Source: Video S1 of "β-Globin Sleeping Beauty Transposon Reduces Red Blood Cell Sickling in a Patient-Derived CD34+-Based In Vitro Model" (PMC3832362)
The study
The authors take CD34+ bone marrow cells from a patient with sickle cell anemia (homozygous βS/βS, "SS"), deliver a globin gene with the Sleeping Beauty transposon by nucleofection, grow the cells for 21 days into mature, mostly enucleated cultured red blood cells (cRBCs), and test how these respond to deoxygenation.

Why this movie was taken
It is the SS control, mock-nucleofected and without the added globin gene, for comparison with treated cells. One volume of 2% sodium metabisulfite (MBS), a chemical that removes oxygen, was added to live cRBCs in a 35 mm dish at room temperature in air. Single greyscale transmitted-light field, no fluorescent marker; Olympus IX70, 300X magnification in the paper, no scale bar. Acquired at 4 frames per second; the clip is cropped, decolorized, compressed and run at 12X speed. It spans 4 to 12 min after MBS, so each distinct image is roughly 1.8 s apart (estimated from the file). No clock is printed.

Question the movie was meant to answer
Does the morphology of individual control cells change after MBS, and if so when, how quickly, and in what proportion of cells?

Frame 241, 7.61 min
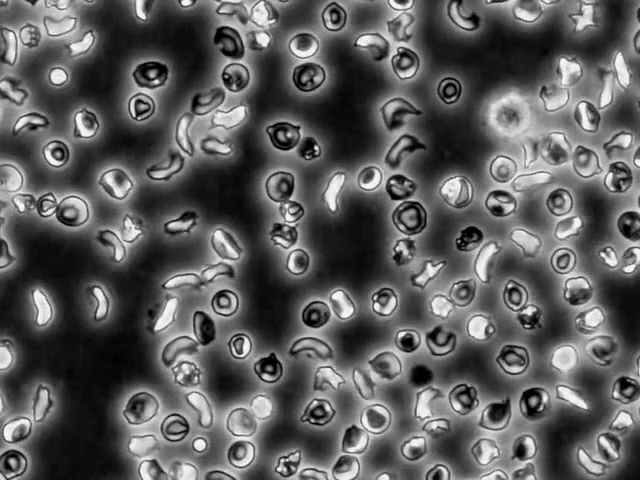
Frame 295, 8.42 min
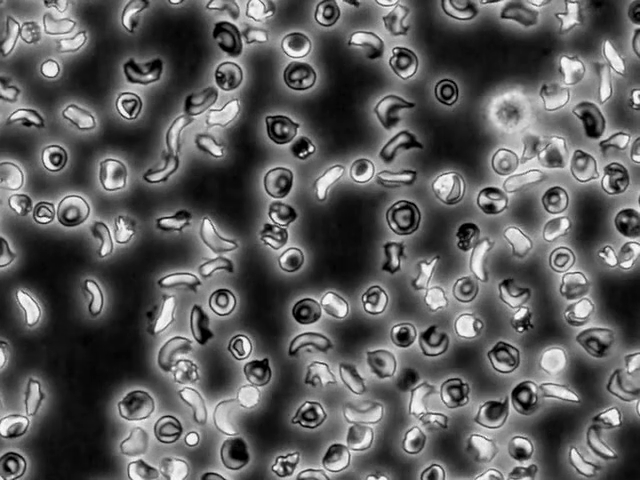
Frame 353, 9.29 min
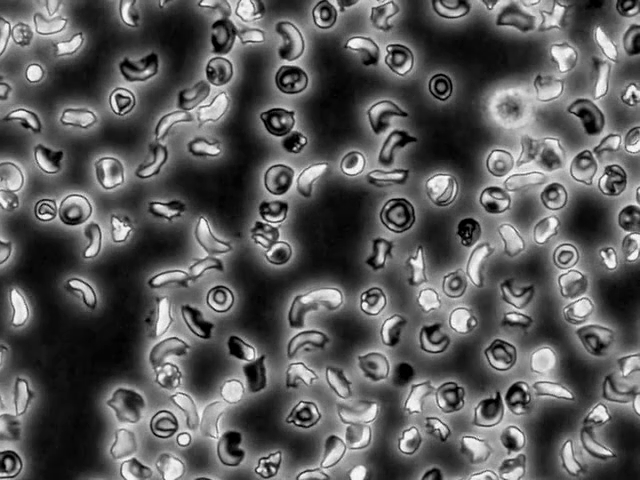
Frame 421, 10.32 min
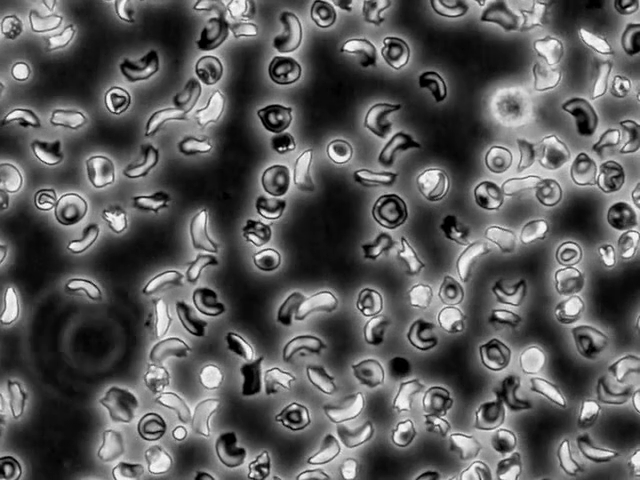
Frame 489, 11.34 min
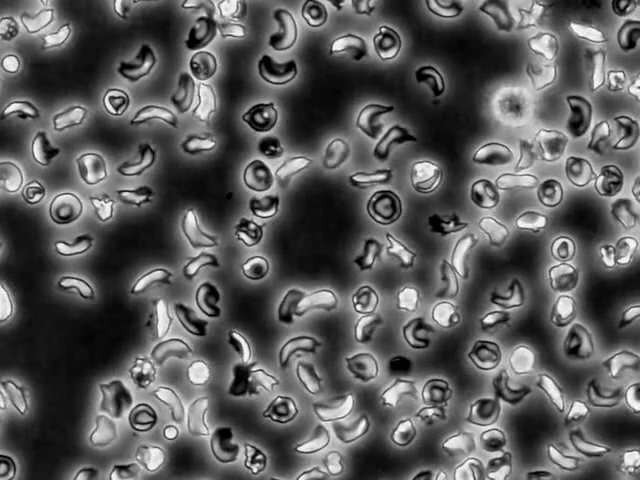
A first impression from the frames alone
Discs seem to darken across their interior just before or while their outline collapses. Seen: several discs with a ring and dimple show a broad dark interior while still nearly round or oval, then become cups, half-moons or many-pointed cells in the next sampled frames. In the broad lower-left disc a mottled dark patch occupies the centre before the rim develops points. Inference: this may be an optical sign of polymer or of a thickening, deepening dimple before the membrane is visibly bent, giving an earlier onset time than outline change. Tipping or a phase-contrast inversion with thickness could do the same.

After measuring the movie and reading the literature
Sickling cells change inside slightly before outline settles
When these sickle red cells collapse, the light and dark pattern inside starts to change at about the same time as the outline but finishes a few seconds sooner, and since it ends brighter about as often as darker (8 darker, 9 brighter, 4 neither of 21), it is no reliable early warning.

The first reader saw discs darken inside before their outline collapsed and asked whether this was polymer appearing before the membrane bends. The evidence speaks mainly against that. Only 4 of 21 converting cells, and 2 of 14 in the second movie, darken by 15% before the outline is a fifth changed; 2 of 15 cells that never converted darken as much.

The darkening itself is real in the named cells, which I followed frame by frame. The upper-left disc darkens over frames 236-241 and is a half-moon by about 247. The bottom disc fills with a black patch while still near-round, but its outline has begun to move by then. The broad lower-left disc had its dark centre for more than 100 s beforehand. Frames are about 0.9 s apart, so stills often 14 s apart could not order a collapse of 10-20 frames.

In 21 cleanly tracked cells, brightness and outline begin together (-0.5 frame, p = 0.12). The pattern inside seems to start earlier, but artificial cells made to change inside and outside at once show the same offset. What differs is the pace: the pattern is half changed 2 frames before the outline in 17 of 21 cells and 4 frames before circularity in 19 of 21. This survives backward tracking, the artificial cells and a fixed disc that ignores the contour. It is not there when mean brightness is used (0 frames, p = 0.61).

The second movie is mixed: no lead over outline with the pattern measure (p = 0.40), a small one against artificial cells, a clear one with the fixed disc. It is also SS cells with metabisulfite, so absence in non-sickling cells is untested.

The sign is not fixed: 8 cells end darker, 9 brighter, 4 neither. The simplest reading is that the disc folds and phase contrast turns thickness and slope into dark or bright, while the projected outline takes a few seconds longer to settle. Timing and sign are measured; folding, thickness and polymer are not.

The source paper says cells sickle within seconds and scores every 256 frames; the passages, Figs 3-5 and Fig. S1 do not order interior against outline. PMC11008125 already describes shape and dark coarse texture changing in single sickling cells. What is left is a short, metric-dependent lag, a modest refinement. Polarised light or quantitative phase would settle the small early-dark subset.

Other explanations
1. Polymer made visible before the membrane bends (first reader). FOR: 4 of 21 and 2 of 14 cells darken before the outline is 20% changed. AGAINST: no onset lead, brightening as common, and 2 of 15 non-converters darken as much. Probability 0.10.
2. Tipping of the disc. FOR: some cells narrow as the ring moves sideways (19, 32, 70). AGAINST: tipping alone does not give notched or many-pointed ends (1, 45, 48). Not separately measured. About 0.13 as main cause.
3. Measurement artefact. FOR: onset of the pattern carries +1 frame of bias; the lead depends on the metric (mean 0, pattern 2, fixed disc 3 frames). AGAINST: the half-change lead survives backward tracking, synthetic cells and the fixed disc in the main movie. About 0.07.
4. Coarse sampling of the first reader's stills (often 14 s apart) made stages of one 10-20 frame collapse look like a separate pre-stage. This accounts for part of the original claim, clearly in cell 45, and is compatible with all of the above.

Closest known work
Nearest, PMC11008125 (opened): single SS red cells under fast deoxygenation, 'peculiar shapes and dark coarse texture', with shape factors and intensity skewness and kurtosis against time. Same: interior optics and shape both change in sickling. Left as new: a measured order (onset together, pattern half-change 2-4 frames earlier) in cultured cells with MBS; no lag was found in the passages read.
PMC11594999 (opened): fluorescence lifetime foci in round non-sickled SS cells on fixed films, read as nucleation. Same idea of an interior sign in round cells; static and a different contrast.
PMC13150679 (opened): shape-based tracking; no interior-first result in the passages found.
PMC4992839 and PMC10419148 (not opened): phase or holographic imaging of SS cells.
PMC3832362 (source, opened).

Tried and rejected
A whole-field change map gave hundreds of false peaks from cell jitter. Automatic seeds caught gaps and inner rings, so main-movie cells were hand-seeded and 21 kept after contour review. In S2, 56 candidates were found, many of them contour slips, and 14 kept. Rejected: a lead in onset; darkening as a general sign; my first statement that cells 48, 49 and 15 are dark for 4-10 s ahead of outline change (a check keeps only 49). Weaknesses: selection by eye, cells of one field treated as independent, several timing measures tried without correction.

